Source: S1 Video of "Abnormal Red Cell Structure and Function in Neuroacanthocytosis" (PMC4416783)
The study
The authors examine the shape, membrane proteins and mechanical behaviour of red blood cells from people with pantothenate kinase-associated neurodegeneration (PKAN), their relatives and healthy donors. PKAN belongs to a group of inherited neurodegenerative disorders in which acanthocytes, red cells with thorny protrusions, can be found in the blood.

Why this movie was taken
It is part of the single-cell deformability tests. Human red cells from one PKAN patient (which patient is not stated) flow through a microfluidic device with channels 7 µm wide, meant to imitate the microcapillaries. It is a single grey-scale view, without fluorescent markers, taken with a 100x oil objective and a high-speed camera. The narrow channels are on the left, with dark and bright wall outlines, and open into a wider space on the right. The file has 156 frames; the frame interval is not given, and no clock or scale bar is printed.

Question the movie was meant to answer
What shapes do a PKAN patient's red cells take inside the narrow channels and after they leave them?

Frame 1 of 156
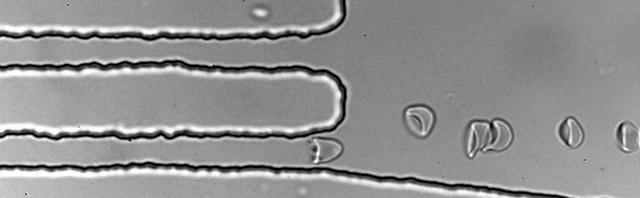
The human red cell is a sac of haemoglobin solution with no nucleus, and its deformability comes from three things: more membrane than its volume needs, a fluid interior, and an elastic spectrin skeleton anchored beneath the bilayer. A healthy resting cell is a biconcave disc about 8 µm across, so it must fold to pass a 7 µm channel. In healthy blood, flow that is fastest along the centre line usually pushes the middle of the cell forward while the rim trails, giving a parachute shape, and the skeleton restores the disc once the load is gone. The experiment asks whether this PKAN patient's cells can fold and recover, since changed membrane-skeleton anchoring or lost surface area could stiffen them.

Here, the cell at the mouth of the lower channel is parachute- or bullet-like, with a smooth rounded nose toward the wide chamber, which suggests flow in that direction. Its trailing edge is uneven, and a still frame cannot separate a puckered rim from acanthocyte spikes. The cells already outside, two of them touching or overlapping, are still creased or cup-like, with mostly smooth outlines and no obvious thorns. They are probably folded discs still recovering, or discs seen tilted, and later frames should help decide.

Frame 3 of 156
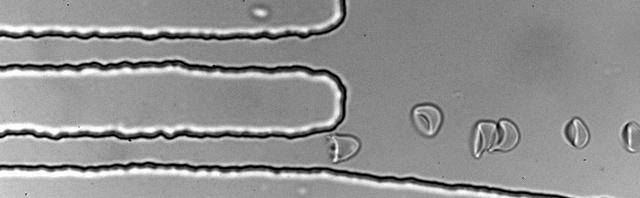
The leading cell begins to reopen as the channel walls withdraw: its trailing rim spreads by about a tenth in two frames, while the nose stays rounded and the overall fold persists. It advances a little under half its own length over this interval, nose first, which confirms flow toward the chamber. The cells ahead move less than half as fast, and those farther out slower still, as expected when the same fluid spreads into a wider space and the shear holding the fold weakens.

The exiting cell's uneven trailing edge travels with it almost unchanged, so it belongs to the cell, though rim folds and spikes remain equally possible. The cells already outside keep their creases and cup-like hollows without obvious tumbling or unfolding, and the pair stays together. Relaxation of healthy red cells has been measured at 100-300 milliseconds [PMC7303906], and this high-speed interval is probably much shorter, so the incomplete recovery is not yet evidence of stiffness.

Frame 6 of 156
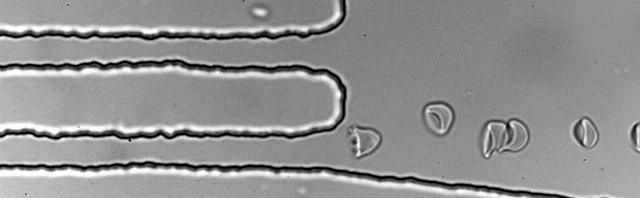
The released cell is now clear of the channel walls but still keeps its bullet shape, with at most a slight flare of the trailing rim toward a bell. Its advance shortens from frame to frame as it drifts away from the side wall toward the space beyond the divider, following fluid that spreads and slows. The load holding the fold is therefore falling, while the membrane skeleton, resisted by the viscosity of the membrane and haemoglobin, has had little time to reopen the disc.

The small points along its rear edge persist without wall contact, so local squeezing by the wall is not needed to maintain them. They could still be rim puckers that have not relaxed, or true spicules.

The cells ahead keep their hollows and creases. The pair travels as a unit, and its rear cell keeps one pointed corner, probably a fold end. Shared speed alone cannot distinguish adhesion from simple overlap.

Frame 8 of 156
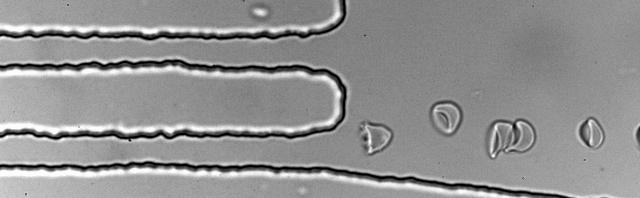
The released cell is still in the slow part of its recovery: it moves on by well under one cell length and drifts a little further from the side wall, while its tapered nose and wide, ragged rear hardly change. The points along the rear keep their spacing, so they are stable on this timescale, whether puckers or spicules.

The cells ahead also hold their shapes and barely rotate. Their hollows or creases lie mostly on the side toward the channel, including in the two-lobed cell farther out. Randomly tilted resting discs would show hollows facing in various directions, so these are more probably leftover parachute folds, with the rim still trailing the centre. A permanently cupped cell aligned by the flow could look similar.

The newly released cell gains on those ahead because it is still in faster fluid. The pair keeps its contact and arrangement, which still does not show adhesion.

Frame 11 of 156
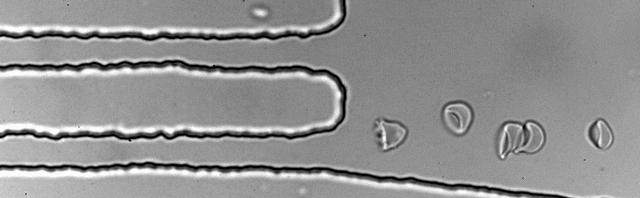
The red cells keep their folded or cupped shapes while the slowing flow carries them on, so recovery remains too slow to see clearly over three frames. The newly released cell moves about a third of its length and keeps its bell form, with the row of small points still along its trailing rim. It closes slightly on the cell ahead, as expected where fluid decelerates.

The line of cells works as a rough recovery series, because those farther out have probably been free longer. At the speeds seen here, the farthest cell should have left about sixty frames before the newest, if both took this channel. It is shorter along the flow and lacks the ragged rear, but a crease still crosses it, with a dark crescent behind. This probably is a bowl seen obliquely, its mouth facing upstream. Partial reopening would explain the difference, but so would individual variation or orientation. Without a frame interval, persistence of the cup cannot yet be called stiffness.

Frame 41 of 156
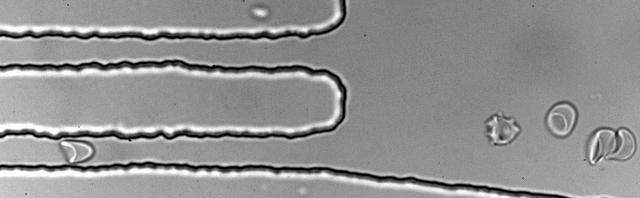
The released cell has changed from a bell into a thorny body of much the same length and width. Its front flanks first became dented and angular and then carried distinct points by about frame 30, without wall contact, so true spicules fit better than the puckered rim I left open earlier. Channel flow probably stretched the front membrane smooth and left spicules prominent at the slack rear; as the load fell, the membrane skeleton let the front spicules stand out again. One point from the trailing rim also shifts inward across the body, so turning or opening of the rim probably exposed some of them. This fits an acanthocyte, but an echinocyte, which storage or a glass surface can produce [PMC10288613], could look similar.

The cell ahead has become a smoother oval and its slit-like hollow has widened into a bowl, either by partial unfolding or by turning. The pair keeps its folds and close arrangement, so recovery differs between cells.

A new cell has entered the lower channel, moving about three and a half times faster than the thorny one. It is an uneven bullet with a smooth nose and trailing rim tips, so this cell folds readily and spikiness is not universal here.

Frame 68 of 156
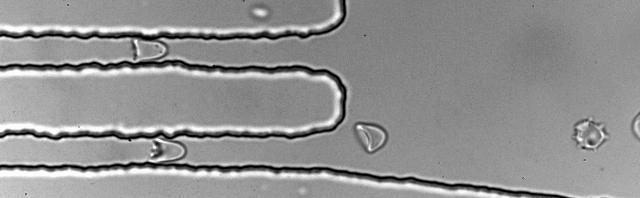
The red cells now show two kinds of response to the same channel, which suggests that spikiness belongs to individual cells. The smooth parachute seen earlier in the lower channel has left without sprouting thorns. Its trailing rim has spread about a fifth wider than it was between the walls, so the fold is starting to reopen, although some tilting may add to this. The thorny cell, free much longer, has more points around its outline, and its former nose has blunted into a narrow spike, so the spiky form keeps developing and is not a passing stage of recovery. Its fairly even points make a crenated disc (echinocyte) a stronger alternative to a true acanthocyte.

The next cell in the lower channel has a smooth nose and a knobbly rear, as the thorny cell did, so it probably carries spicules that the load flattens in front. The cell in the upper channel has finer rear points, and two small spots on its front half travel with it inside a smooth outline. These may be spicules seen end-on, so a smooth outline need not mean a smooth surface. Both cells advance at about the same speed: the rough cell still folds enough to be carried without visible delay.

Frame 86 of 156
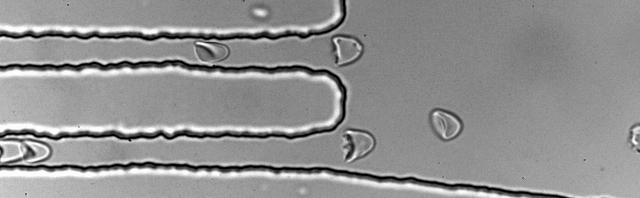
The red cells are reopening as the walls withdraw: the two channel cells have reached their mouths almost together, each a fifth to a third wider and slightly shorter than it was in the narrow part. Their front outlines stay largely smooth, although the upper cell's is becoming angular, and the lower cell keeps its cluster of rear knobs. Widening therefore starts before front points break the outline. Falling shear and release of bending and skeletal strain probably drive this together. The upper cell keeps its small rear points and at least one of the spots on its front half.

The parachute-like cell ahead is still a smooth wedge with a narrow hollow; its rear corners have rounded slightly but its length and width barely change, so after quick widening at the mouth its unfolding is slow. The thorny cell is still spiky as it leaves view.

A new upper-channel cell is folded obliquely, like the asymmetric "slipper" that healthy cells can also adopt. In the lower channel, two smooth-nosed cells travel nested, the follower's nose apparently in the leader's hollow; flow can produce such trains without adhesion.

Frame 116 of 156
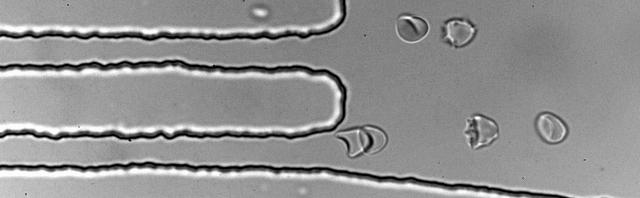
The red cells separate further into spiky and smooth recoveries once the flow stops holding them. The leading upper-channel cell, which left with a smooth front outline, now has points around much of its outline and a clear centre. One of its front spots reached the edge as a point on the way, so at least some front spicules were already there and came into profile by rising, by turning, or both. Its partner from the lower channel left at nearly the same moment but remains bell-like, with rear knobs, a newly angular front and only small points along one flank, so recovery differs between cells, or their orientation does. The parachute-like cell has meanwhile gone from a wedge to a smooth oval with a hollow, supporting partial unfolding without spicules, though rotation may contribute.

The slipper has opened into a smooth, nearly round cell with an oblique crease, probably an incompletely unfolded cup. It has caught up with the cell ahead as the flow slows.

The nested pair leaves still overlapping and is about a fifth shorter than in the channel, as its cells shorten and overlap more deeply. The leader's narrow hollow broadens into a crescent, suggesting its rim is reopening, while the follower keeps a deeply concave rear with two rim tips. Their continued contact still does not show adhesion.

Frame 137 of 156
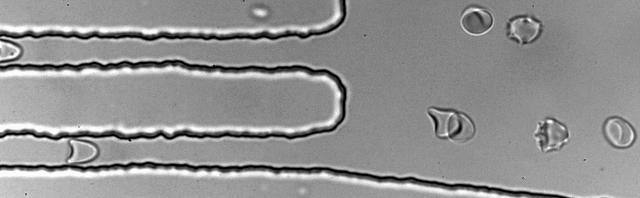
The lower-channel cell that lagged as a bell is now following its upper-channel partner into a spiky form: its former nose has become a corner and short points stand along one flank, while the other front flank is still fairly straight and the rear knobs remain. Its length and width are almost unchanged, so the change is mainly in the outline, not a contraction. The difference I noted between the two was therefore at least partly timing, although rotation may help reveal the front points. Three cells have now gone from smooth in front to pointed, which fits spicules flattened by load and restored by the membrane and its skeleton.

The smooth cells recover without spicules. The slipper is slightly rounder, its crease partly replaced by a bowl-like hollow, and the oval cell's hollow is wider, so both are probably reopening as cups, with some turning.

In the nested pair, the leader keeps a smooth, curved front, but the follower retains a concave rear and one drawn-out rim corner. Contact with the leader may hinder its unfolding.

A new lower-channel cell forms a nearly classic parachute, smooth-nosed with two trailing rim tips, so some of this patient's cells fold much as healthy cells do.

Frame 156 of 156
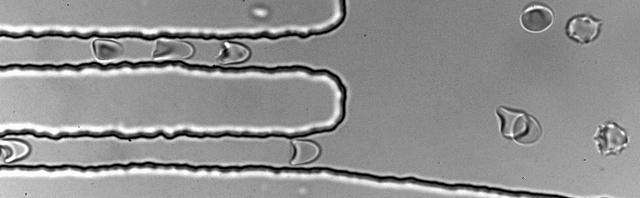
The two newest spiky cells have nearly stopped changing. The upper one keeps its short points around a clear centre, with one front point drawn out farther. The lower one keeps its rear cluster while the points along its flank and nose become a little clearer. Both hold almost the same length and width, so any further pull by the membrane skeleton, or turning, is slight over these frames. The former slipper stays smooth and bowl-like. In the nested pair, the follower keeps its concave rear and drawn-out corner, so its recovery is the slowest here, and contact with the leader may still hinder it.

The lower parachute crosses most of the visible channel with almost no change, suggesting that flow load and elastic resistance are balanced. In the upper channel, three cells fold differently: one is ragged-reared with a dark spot on its front half, probably a spicule seen end-on; one is long and oblique; one is short and creased, with its rear squaring off as it travels. The long one gains slightly on the cell ahead and draws away from the short one, but over the same stretch all move within about five percent of the parachute, so transit speed barely separates these shapes. Another smooth-nosed cell enters the lower channel. Without healthy controls, the movie shows mixed shapes, not their cause.

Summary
Red cells fold because they have spare membrane, a fluid interior and an elastic spectrin skeleton. In the channels, wall confinement and faster central flow hold the fold; after exit, the load falls and skeletal elasticity, slowed by viscosity, reshapes the cell. Cells tracked through the mouth widen by roughly a fifth to a third within about ten frames, then change outline slowly at nearly constant length and width. With no frame interval, times are in frames only.

The first cell left as a bullet with a pointed rear, opened into a bell (frames 1-8), had points on its front flanks by about frame 30, and was spiky from frame 41 until it left view near frame 90. Two cells that reached the channel mouths together at frame 86 followed: the upper was spiky by frame 116, while the lower was still a bell then, gained points along one flank and an angular nose by frame 137, and kept its rear cluster to frame 156.

Other cells opened smoothly. A parachute (frame 41) was a wedge at frame 86 and an oval with a hollow by frame 116; a slipper (frame 86) became a round bowl by frame 156. In the nested pair released around frame 116, the follower was still folded at frame 156. Cells entering late were again parachute-like, oblique, creased or ragged-reared.

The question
This movie answers partly. In the channels, this patient's cells form parachutes or bullets (frames 1, 41, 137, 156), oblique slippers (86) and shorter creased or ragged-reared shapes (156). Front outlines are mostly smooth; points in profile, where present, gather at the rear. After exit, three cells followed throughout became spiky (41, 116, 137, 156), while others became smooth ovals or bowls (116, 156) and some stayed folded.

So the cells can fold, and their recovered shapes are mixed. The movie cannot separate acanthocytes from echinocytes, or unfolding from rotation. It covers one patient and few cells, with no healthy control or time scale, so it does not show abnormal stiffness or a PKAN effect.

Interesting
1. Flow hides spicules from the front outline. Points show at the slack rear and appear in front within about 15-50 frames of exit. Front membrane tension probably flattens them, but not always completely: in the upper channel, one cell before exit and another late in the movie carry small spots on the front half, and in the first of these a spot reached the outline as a point around frame 101-105. I am fairly confident of the sequence, less so of how much is true regrowth and how much is turning. Test: vary flow speed and channel width, and image single cells in three dimensions.

2. Spiky and smooth cells share the same channels. They could differ in cell age, surface area or membrane-skeleton anchoring, or some may have crenated during storage or near glass, both known to turn healthy cells into echinocytes [PMC10288613]. I am confident of the mixture but not of its origin; the fairly even points favour echinocytes. Test: compare fresh and stored blood, add albumin, separate cells by density, and run controls.

3. Overlapping pairs persist after exit: one from frame 1 until it left view near frame 58, another from frame 86 to 156. Contact may slow the follower's unfolding. Adhesion is possible, but flow alone could keep them together, so my confidence is low. Test: dilute the cells, remove plasma proteins, and pull pairs apart with optical tweezers.

